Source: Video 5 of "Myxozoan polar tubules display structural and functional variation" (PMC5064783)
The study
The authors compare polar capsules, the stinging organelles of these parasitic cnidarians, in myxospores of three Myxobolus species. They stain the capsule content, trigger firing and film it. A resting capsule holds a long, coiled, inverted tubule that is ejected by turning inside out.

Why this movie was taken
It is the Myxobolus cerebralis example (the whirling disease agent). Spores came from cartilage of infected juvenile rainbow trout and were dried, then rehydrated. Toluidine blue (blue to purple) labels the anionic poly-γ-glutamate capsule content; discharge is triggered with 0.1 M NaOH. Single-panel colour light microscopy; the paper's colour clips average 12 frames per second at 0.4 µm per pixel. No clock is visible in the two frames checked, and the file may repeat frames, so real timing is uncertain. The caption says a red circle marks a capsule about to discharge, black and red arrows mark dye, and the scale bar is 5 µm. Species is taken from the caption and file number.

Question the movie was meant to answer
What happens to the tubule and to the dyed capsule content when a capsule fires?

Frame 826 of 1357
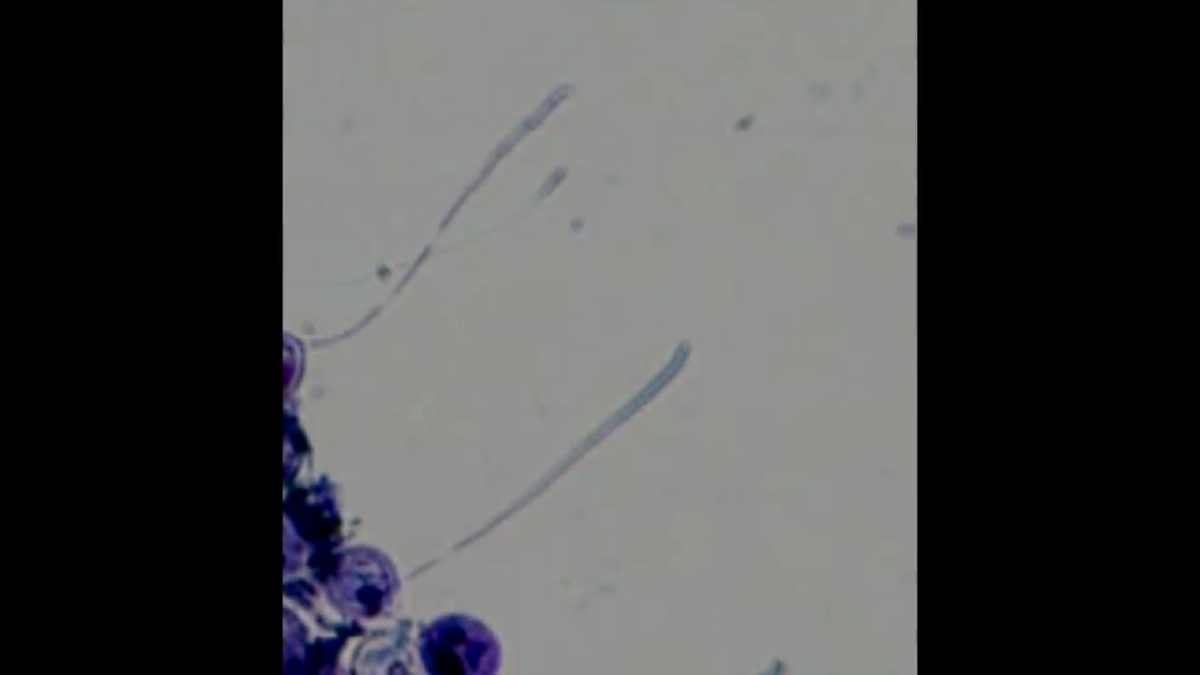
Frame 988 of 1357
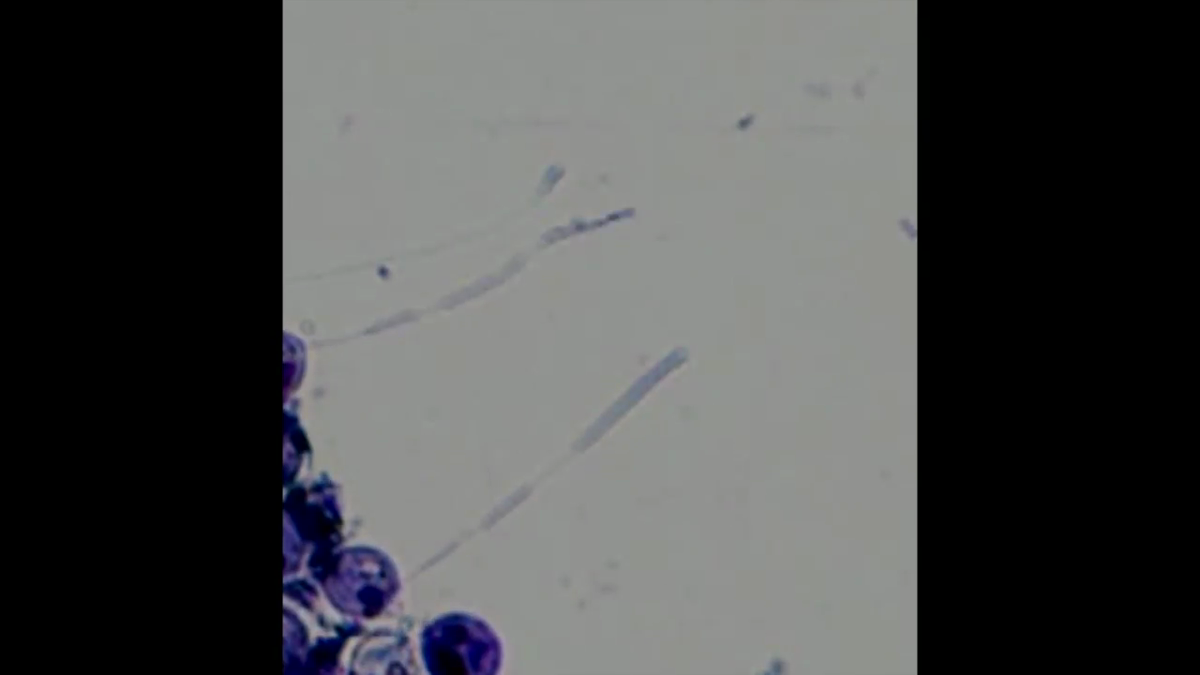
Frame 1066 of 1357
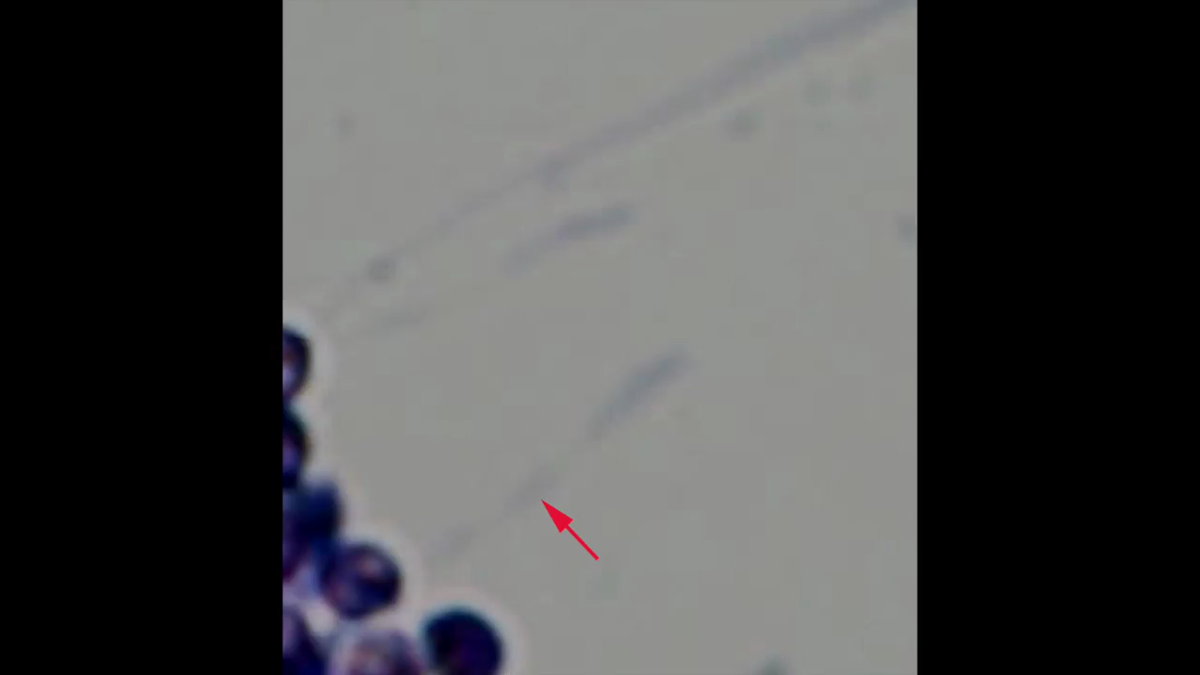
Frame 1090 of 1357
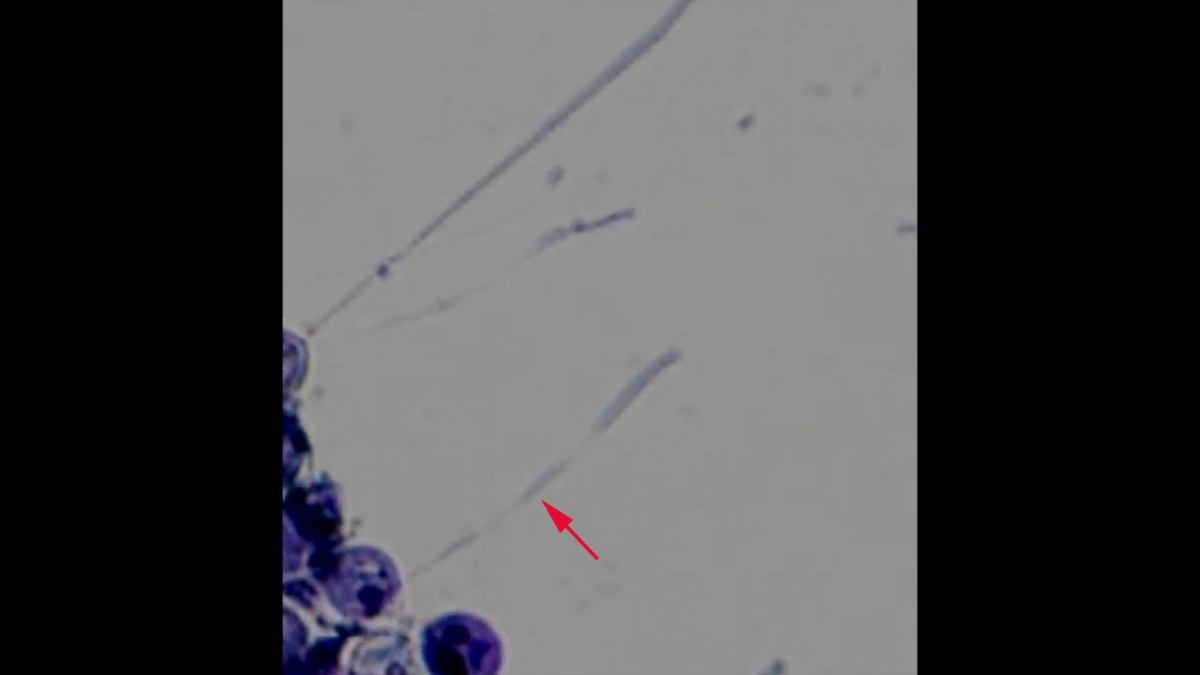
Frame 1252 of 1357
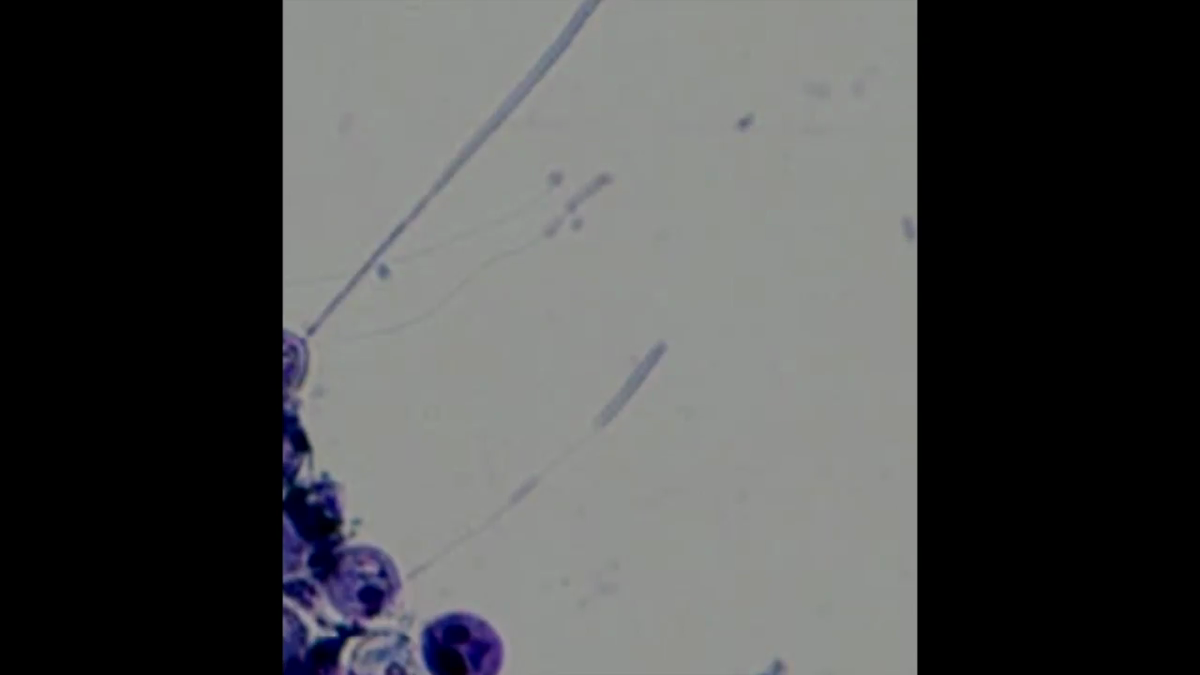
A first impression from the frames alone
Content travels as discrete plugs toward the tip, leaving a fine strand behind. The frames show stained segments advancing while the base stays put and the tip shifts little. The middle segment merges with the distal one, and a proximal segment then follows nearly to it. The caption names liquid movement, but not plug formation, one-way travel or merging. Inference: the wall narrows behind each plug and squeezes it outward, or smaller bulges drain into a larger, lower-pressure one. Pressure from the capsule seems less able to push through an almost closed strand, which makes local wall behaviour the more interesting driver.

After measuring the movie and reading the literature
Dye plugs creep outward in fired stinging tubule
More than a minute after a whirling-disease spore fired its stinging thread, two separate plugs of dyed content were seen creeping toward the tip, one of them joining the dyed mass there, with a nearly empty strand left behind; what drives them was not tested.

What could not be tested comes first. Nothing in these files separates pressure from the capsule, wall squeezing, sliding gel and outside flow: no base was cut, the strand is probably near the blur limit, and no floating particles were found to show flow. The mechanism is open.

A whirling-disease spore fires a hollow tubule. The authors say dyed content entered it and then returned to the capsule, with none released. The final footage, labelled 80 seconds later and four times faster, shows content behaving differently in the tubule.

In steady frames 1090-1357 of the main tubule, 2 of 2 stained plugs move toward the tip (87 of 87 and 14 of 14 centroid steps), while the base stays put. One of the two joins the distal segment at about frames 1141-1160; the other ends 12 px short. Strand on either side of the proximal plug carries a fifth or less of its dye, so it is depleted, not merely out of focus. Before that, one pale break also moved outward. Kymographs show outward motion in 3 of 3 tubules where they worked, with a second merger in the second tubule; but several breaks in the third barely moved, and the oldest tubule was judged only by eye.

Several results go against the first reading. An unmarked cut between frames 979 and 982 hides how the middle plug formed. Content is not simply passed along: total tubule dye falls 31%, the proximal plug loses 24%, and the distal segment shrinks from 122 to 92 px even though it takes in a plug. The references changed by -4% to +16%. Leakage, water loss and dye chemistry in alkali cannot be told apart. The strand is as pale ahead of the plug as behind it, which does not favour squeezing from behind. Plug speed rises three- to fourfold overall but not steadily. A stained stub at the base late on leaves some room for push from the capsule.

My preferred inference, about even odds, is uneven emptying of a contracted elastic tubule into its wider distal part.

The paper marks 'movement in the tubule' and plots capsule dye for 90 s (Fig. 1d); Fig. 2 concerns another species. It does not describe plugs, direction or merging. Ceratonova shasta is the nearest other report opened: a closed tubule that keeps its dye. Other movies of the paper, 4 of 4 opened, are other species without late footage and cannot confirm or refute this. It remains one movie of dried, dyed spores in alkali.

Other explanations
1. Capsule pressure pushing plugs with clear fluid, about 17%. For: a stained stub appears at the base (0 to 27 units). Against: the proximal plug speeds up three- to fourfold behind a long, nearly dye-free strand; capsule darkness changes only -2 to -4%. Not excluded.
2. Stained gel or dye-polyanion droplets sliding in a clear tube of constant bore, about 17%. For: sharp plug ends, wall unresolved. Against: filled parts look wider (9-16 vs about 7 px) and no wall lines flank the strand. Not excluded.
3. Outside flow or tension moving content tipward, about 11%. For: tubules come to lie up and to the right. No free particle was found to test it. Not excluded.
4. Rotating ribbon or an uneverted inner tube, about 3%. Against: unequal speeds, merging, 5-8 fold lower integrated absorbance in strand than in the plug.
5. Focus, compression or splice artefact for the motion itself, about 2%. One cut and several refocusings are real, but 1090-1357 is steady. The middle plug's sudden appearance IS a splice effect.

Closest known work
Nearest, opened: PMC5064783 (the source). Same: tubule, dye, late 'movement in the tubule' and dye going forward then back. Left as new: late content is in separate plugs moving outward (2 of 2 tracked in the main tubule), 1 of 2 merging, with falling total dye.
PMC5566210 (Ceratonova shasta; opened at passages): closed tubule, dye enters and is retained; no plug motion in the passages read.
PMC3944512 (Nematostella; opened at passages): content injected until the capsule is swept out; not trapped plugs.
PMC7526891 (microsporidian polar tube; opened at passages): nuclei move at about 270 µm/s and pause in a different organelle.
Search results only, NOT opened: PMC7615153, PMC12246029 (plug formation and collapse in tubes), PMC9205923 (nematocyst mechanism).
Searches in checks found nothing closer; they cover open papers by title and abstract only.

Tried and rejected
The kymograph of a check had a wrong base point and the trace of a check locked onto a spore; replaced by checks. The pre-cut gap speed of 0.063 px/frame was dropped because it disagrees with the segment edges of a check. Kymographs of the oldest tubule (388-700) and of the main tubule at 547-700 missed their targets, so there is no measured early control. By eye the oldest tubule's segments moved little in 388-700, before the X4 footage. Drift test detected the plugs but no free particles. Micrometres and seconds were not computed: no scale bar was seen in the frames viewed and file timing is uncertain.

